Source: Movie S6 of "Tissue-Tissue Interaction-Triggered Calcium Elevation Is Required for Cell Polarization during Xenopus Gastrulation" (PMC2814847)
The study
The authors culture pieces of Xenopus laevis embryo on fibronectin-coated glass, image calcium in living cells, and ask what cue chordamesodermal cells use to become polarized. Chordamesoderm is made by cutting animal caps at stage 9 from embryos injected with nodal mRNA.

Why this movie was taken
It tests the effect of a direct mechanical stimulus. A glass needle, its tip rounded in a flame to avoid wounding cells, is held in a three-dimensional manipulator and pushed gently toward one explant. Cells express the calcium sensor G-CaMP 4.1 (green in the cytoplasm, brighter when calcium rises); red outlines are membrane-RFP. Single panel, 25 frames. The needle has no stated fluorescent label and may not be visible against the dark area. No clock or scale bar is seen in the first and last frames; the frame interval is not stated for this movie.

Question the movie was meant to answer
Does calcium in chordamesodermal cells change when the tissue is pushed with a needle, and if so, in which cells and for how long?

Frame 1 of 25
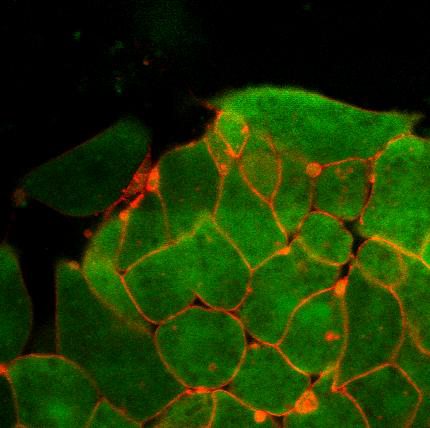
This explant is a sheet of chordamesoderm, the nodal-induced tissue that would form notochord, adhering to fibronectin through integrins and probably held together by cadherin junctions. Membrane-RFP outlines large, closely apposed cells with small interstitial gaps at some corners. At the margin, a broad cell spreads along the free edge, and another lies mostly apart, touching the sheet near membrane-rich strands and blebs.

Resting cells generally keep cytosolic calcium near 100 nM by pumping it out or into the ER. Stretch can raise it within seconds by opening mechanosensitive channels or triggering IP3-driven ER release, and pumps then restore the baseline. G-CaMP reports this because calcium-bound calmodulin makes its fluorophore brighter. The needle therefore asks whether force alone raises calcium, and whether the response stays in the pushed cells or spreads.

For now the tissue appears to be at rest. G-CaMP is moderate and fairly even within each cell, no cell stands out with a strong flash, and neither the needle nor an obvious indentation is visible. The broad marginal cell and its neighbour along the edge are somewhat brighter than most, but unequal sensor inheritance from injected mRNA or cell thickness could explain that as well as higher calcium. Each cell's own change over time will be the meaningful measure.

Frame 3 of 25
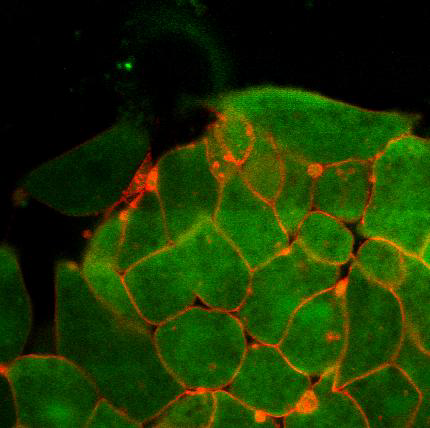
The margin is beginning to take the load, but no cell has answered with calcium yet. A faint curved rim has appeared in the medium beside the notch between the broad marginal cell and the mostly detached cell; it is probably the rounded needle tip, seen by scattered light. The small cells at that notch shift and tilt slightly into the sheet, and the membrane-rich spots along their borders rearrange, while outlines a few cells deeper barely move. Integrin anchorage to fibronectin and the softness of the cells probably absorb the push within the first row or two.

G-CaMP rises nowhere. It dips in the broad marginal cell, but cells the needle is not touching dip by a similar fraction wherever they lie on the same scan lines, so this is an imaging effect of the needle's arrival and not a loss of calcium. The small oval cell fades more, probably because it is also tilting out of focus. Either the strain is still below the threshold for channel opening or ER release, or the response lags behind the deformation.

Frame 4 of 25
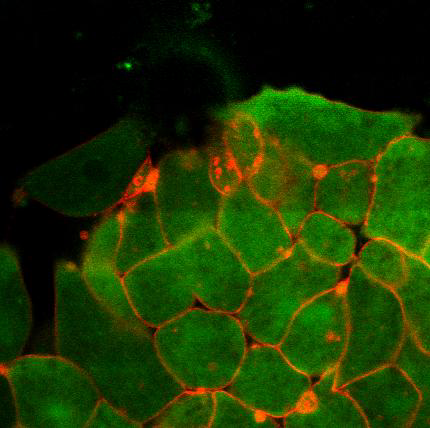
The needle now visibly compresses the first row of cells. As its rim advances into the notch, the two small rounded cells there are shoved inward and sideways, and the broad marginal cell is squeezed from that end. Its smooth free edge crumples into a few scallops on the side nearest the needle, probably because the cell shortens faster than its membrane and cortex can take up the slack. Ruffling is possible, but the sudden onset beside the push favours passive buckling. The neighbouring cell facing the needle loses its crisp outer membrane, probably because that edge is being tipped out of focus.

G-CaMP is somewhat brighter in the crumpled corner of the broad cell, but thickening of the squeezed cytoplasm could explain this as readily as local calcium entry. No cell brightens throughout, and cells two or three rows in barely move or change. Deformation has therefore come before any clear calcium response.

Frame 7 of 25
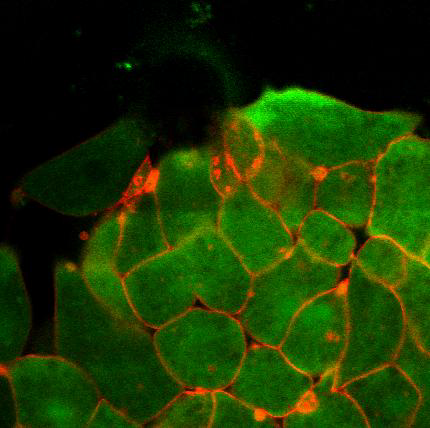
Two cells touching the needle now appear to be raising calcium, each from the end under load. In the broad marginal cell G-CaMP climbs in the crumpled corner and along the adjoining free edge, mostly over the last two steps, while the rest of its cytoplasm changes little. The needle rim and neighbouring outlines hardly move meanwhile, so the thickening I offered earlier no longer explains the brightening well; continued slow contraction or thickening of that corner could still contribute.

The cell facing the needle brightens at the same time, to roughly one and a half times its earlier level at the indented tip, with a weaker rise just behind it. Membrane is being tilted into view at the tip and may add there, but the cytoplasm behind brightens without any gain in membrane signal, so calcium is the better reading.

A source at the strained cortex, either stretch-activated entry or nearby ER release, would fit both gradients, because buffers and pumps slow calcium's spread through cytoplasm. The two small displaced cells, the mostly detached cell and the second and deeper rows do not brighten. Being pushed is therefore not sufficient for a detectable response so far, and nothing has visibly crossed junctions.

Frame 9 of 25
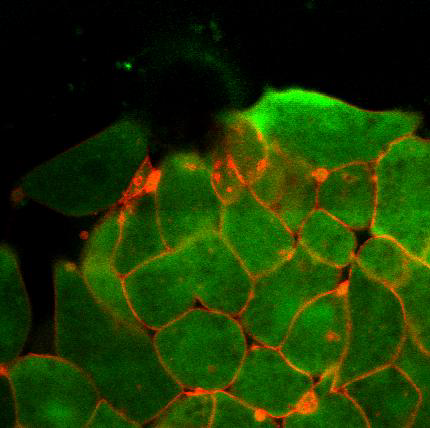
Calcium is spreading inward from the loaded end in both responding cells. In the broad marginal cell G-CaMP stays high in the corner and along the free edge, and the inner cytoplasm now gains too, by roughly a sixth over these two frames, with a smaller gain at the far end. The gradient still falls away from the needle, which suggests that entry or ER release near the strained cortex is outpacing pumps and buffers there, with the excess diffusing or relaying inward; no sharp wavefront is seen.

The cell facing the needle follows the same course. The diffuse glow at its tip has resolved into a membrane-rich spot, so tilted membrane did add to the brightness there, but G-CaMP in the cytoplasm behind the spot keeps rising, which tilt does not explain.

The needle is still pressing: the two small cells and the junctions behind them shift a little further inward, and the larger of the two loses its sharp outline on the needle side, probably by tilting under the tip. Neither brightens. The mostly detached cell is just starting to gain at the end beside the needle, too little yet to call. The second and deeper rows show no G-CaMP rise.

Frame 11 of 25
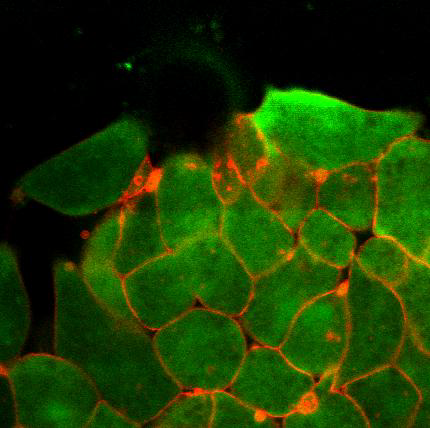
The mostly detached cell has now joined the response, so three cells around the needle have raised calcium. G-CaMP in it climbs by more than half over these two frames, first at the end beside the needle and then toward the far end, while cells away from the needle stay level; a focus shift would not travel along one cell like this. Its rise comes about three frames after the other two. It may have been loaded later or may respond more slowly. A diffusing signal is also possible: in cultured astrocytes, touch-evoked calcium waves spread through gap junctions and, farther out, through released ATP [PMC5640625]. Nothing here separates these.

The broad marginal cell now brightens steadily through its inner cytoplasm, with the corner and free edge still brightest. In the cell facing the needle the rise has also moved inward, from the indented tip toward its base. In both, that fits calcium, or an IP3 signal, spreading from the strained cortex faster than pumps and buffers can clear it. The two small cells and the rows behind show no comparable rise.

The broad cell's diffuse tip withdraws from over the larger small cell, whose membrane regains a sharp cap facing the needle. The needle rim does not visibly move, so active contraction of the calcium-rich corner is plausible, though a small change in needle height could also release that overlap.

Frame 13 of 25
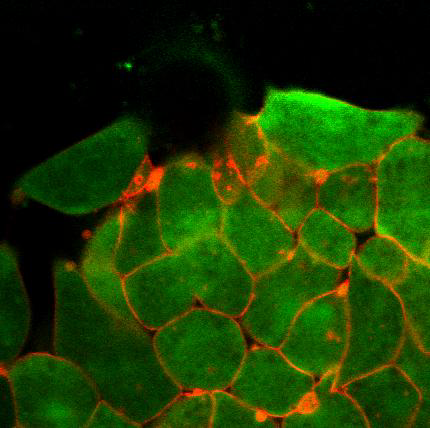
All three responding cells have reached their peak, and calcium within each is becoming more even as the loaded ends begin to recover. In the broad marginal cell G-CaMP falls in the corner and along the small rounded cell and softens along the free edge, while the inner cytoplasm holds level and the far end still gains. In the cell facing the needle the tip dims while the base reaches its brightest. The mostly detached cell peaks at nearly twice its earlier level, with its far end the last to rise.

This pattern fits a weakening source at the strained cortex, with pumps and buffers clearing that end while calcium remains elevated farther away. Channel inactivation, local ER depletion or partial relief of strain could each weaken it. Because the broad cell's corner keeps pulling back, loss of thickness or overlap probably accounts for part of the dimming there.

The needle rim scarcely moves, yet the small cell's membrane cap is drawn into a membrane-rich point toward the retreating corner, suggesting that the two cells remain attached there. The bright base of the facing cell ends at its border with the second row, and the cell behind that border does not brighten, so no wave is entering the tissue.

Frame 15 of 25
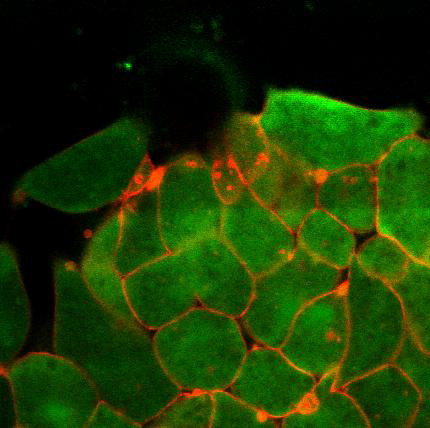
All three responding cells are now clearing calcium while the needle is still in place. In the broad marginal cell G-CaMP falls along the free edge and in the squeezed corner, and this time the inner cytoplasm dims too, leaving a weaker bright strip at the edge. Because the cell's outline barely changes, thinning or loss of overlap is a poor explanation. The cell facing the needle and the mostly detached cell dim in step, though the detached cell is still well above its starting level. Pumps returning calcium to the ER and the medium now probably outpace entry or release. The response therefore looks transient, probably because channels inactivate, stores run down or the cortex relaxes under a held load; the movie cannot separate these.

The membrane-rich point joining the small cell to that corner becomes less sharp, and the small cell's cap looks blunter, perhaps because tension there has eased or the cap has shifted in focus.

The second and deeper rows show no delayed rise, so the response remains confined to three cells bordering the needle.

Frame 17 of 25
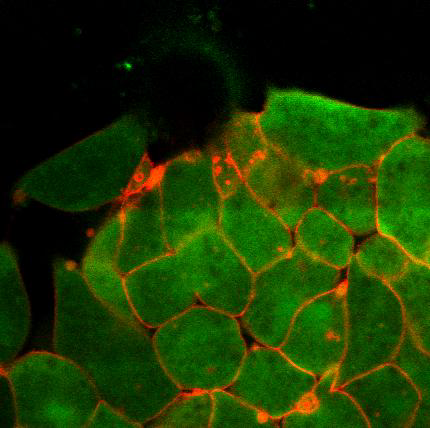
The responding cells continue to clear calcium. In the broad marginal cell G-CaMP fades further in the inner cytoplasm and squeezed corner, and the free-edge strip also weakens, though it stays the brightest part. Its outline hardly changes, so pumps outrunning entry or release remains the better explanation than thinning. The edge strip was already brighter before the push, so thickness or sensor content could account for some of it. The cell facing the needle is close to its starting level, while the mostly detached cell, last to respond, still has the most left to clear.

The compressed front row now recoils slightly. The small, spotted oval cell and the membrane beside it move back toward the needle, mostly in the latest step, while deeper outlines shift much less. The needle's rim has eased back a little, letting elastic cortex and junctions rebound; active cell movement is less likely at this speed. Because calcium had already begun falling in all three cells, this relief cannot have started the recovery, though it may help it along.

No cell in the rows behind shows a delayed rise, even as the load shifts.

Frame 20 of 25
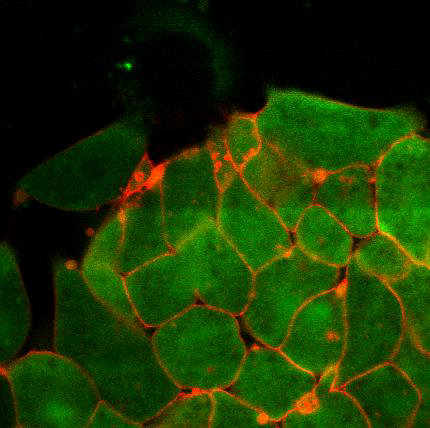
The needle is now backing away, and the front row springs out after it like an elastic sheet. The rim of the tip retreats from the notch, and the larger small cell regains a continuous, rounded membrane outline as it tilts back into focus. The spotted oval cell and its borders follow outward, while cells farther in shift only slightly. This rebound supports the easing I inferred earlier. It probably reflects strain stored in cortex and adhesions, since cells that had lost their junctions or ruptured would be unlikely to return so intact.

The broad marginal cell and the cell facing the needle are nearly back to their starting G-CaMP levels, the broad cell with only a weak edge strip. The mostly detached cell keeps fading but is still about a fifth brighter than at the start. Pumps therefore seem to have removed most of the excess calcium. Unloading so far sets off no second rise in these cells, and neither the rebounding small cells nor the deeper rows show a calcium rise, so gradual release of force does not appear to be an effective trigger here.

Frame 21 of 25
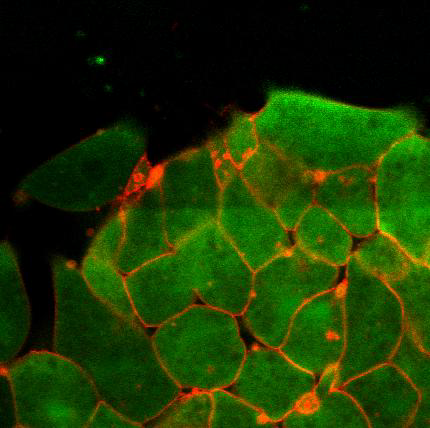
The needle leaves, and no cell gives a convincing second calcium response. The tip's rim has gone from the notch. The broad marginal cell does look brighter along its free edge and in its formerly squeezed corner, but untouched cells brighten by a similar fraction where they lie on the same scan lines, so this is mainly an imaging effect of the withdrawal, the reverse of the dip when the needle came in. A small calcium rise hidden beneath it cannot be excluded. The parts of the two other responders below those lines dim slightly, and the second and deeper rows stay level.

Abrupt unloading therefore does not clearly reopen channels or release ER calcium in cells that had just responded to the push. Their stores or channels could still be recovering, or compression rather than release may be the effective stimulus.

The small cell at the notch loses its sharp cap and bulges outward, with faint membrane wisps beyond it, as if membrane stuck to the glass had been tugged on detachment. Its G-CaMP looks brighter, but it lies on the affected lines and is tilting back into focus. No rupture is visible.

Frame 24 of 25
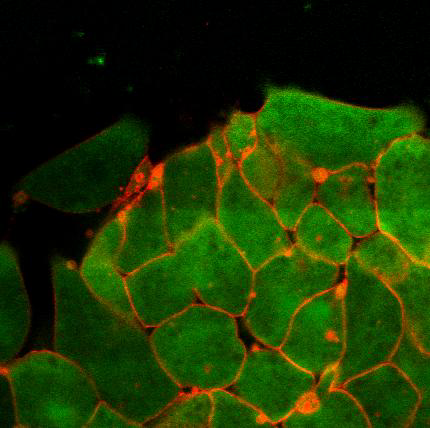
With the needle gone, the front row settles and the last of the calcium response drains away. The mostly detached cell, slowest to respond, continues to dim smoothly toward its starting level, as expected if pumps are removing a remaining excess. The broad marginal cell returns to a nearly even G-CaMP level with a weak edge strip, about where it was before the needle arrived. Its apparent flare at withdrawal fades mostly in the first step, as it does in untouched cells on the same scan lines, so it gives no evidence of a second transient. Sensor signal neither drains from nor floods any pushed cell, which argues against a lasting tear.

The small notch cell regains a continuous, rounded membrane, and a blurred border behind it sharpens, probably as cortex and junctions recoil and the cells settle level. Its G-CaMP stays steady at close to its level before the push, so its dimming under load was mostly tilt and it shows no calcium transient of its own. The second and deeper rows show no delayed rise.

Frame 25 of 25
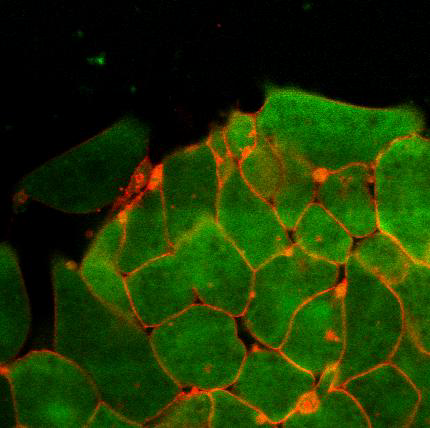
The explant has settled, with no further calcium response in this last step. G-CaMP in the broad marginal cell, the cell facing the needle and the mostly detached cell is close to its level before the push, so pumps and residual leak are probably near balance again. The small notch cell keeps its rounded membrane, and the junctions around it hold their places, so most of the elastic recoil appears to be over. Neither sustained calcium elevation nor leakage of sensor is visible, which argues against an open wound.

Deeper rows remain quiet too, although the movie ends too soon after withdrawal to exclude a slow response. Within this recording, one push produced a transient rise in three cells bordering the needle, which began and mostly cleared while the needle was in place; release added no clear response, and the second row never joined. Whether the later detached cell was triggered by its own load or by a signal from its neighbours remains unresolved, as do the calcium source, entry or ER release, and any later effect on polarity.

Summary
Cells in this chordamesoderm explant hold cytosolic calcium low with pumps; force can raise it through stretch-activated entry or ER release, which G-CaMP reports. The frame interval is unknown, so times are frame numbers. At frame 1 the tissue appears at rest. The needle's rim shows from frame 2, and by frame 4 it shoves small cells inward and crumples the near end of a broad marginal cell. Calcium rises from about frame 6 in two cells at the needle, the broad marginal cell and the cell facing the tip, starting at their loaded ends and spreading inward. The mostly detached cell on the needle's other flank follows from about frame 9, again from the needle side, and nearly doubles its signal by frame 12. All three decline from about frame 13 while the needle is still in place; the first two are near baseline by frames 18–20 and the detached cell by about 24. Cortex and junctions let the front row rebound as the needle eases off (frames 17–20). Withdrawal at frame 21 brings no convincing second rise, and the second and deeper rows never respond. Pumps probably drive the recovery; the calcium source is unresolved.

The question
Yes for this explant: calcium rises when the tissue is pushed, in three cells bordering the needle and not in the rows behind. Peaks are roughly 1.6 to 1.9 times the starting signal, and each rise lasts about 12 to 15 frames, which cannot be converted to seconds. Untouched cells stay level meanwhile, which argues against a general focus or lamp change. Brightness does shift along whole scan lines when the needle arrives and leaves, in touched and untouched cells alike; the apparent flare at frame 21 is mainly of this kind. With one push, a short baseline and no calcium-insensitive cytoplasmic reference, coincident spontaneous activity is not fully excluded, though three neighbouring cells responding around the needle make it unlikely. In the authors' Movie S7, which begins on this movie's last frame, a second push again raises calcium in these cells and also in cells behind them, so confinement to the front row is not fixed.

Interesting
1. The detached cell responds about three frames after the other two, from the needle side. It may have been loaded later, or a signal such as released ATP may have reached it; in astrocytes, touch-evoked waves use both gap junctions and ATP [PMC5640625]. I am sure of the delay, unsure of the cause. Apyrase or a gap-junction blocker during identical pushes would separate these.

2. The broad cell's diffuse tip withdraws from over its small neighbour around frame 11 and its corner keeps retreating to about frame 15, while the needle's rim holds still and calcium is high. Calcium might activate actomyosin and retract that protrusion, or a change in needle height may have released it. I am sure of the lasting withdrawal, unsure of the cause. Buffering calcium with BAPTA or inhibiting ROCK would test it.

3. The two small cells are displaced most yet show no rise here. In Movie S7 the small spotted cell flashes first and strongly, so it can respond; it may need a different load, or tilt may have hidden a small rise. Ratiometric volume imaging with repeated, force-calibrated pushes would tell.

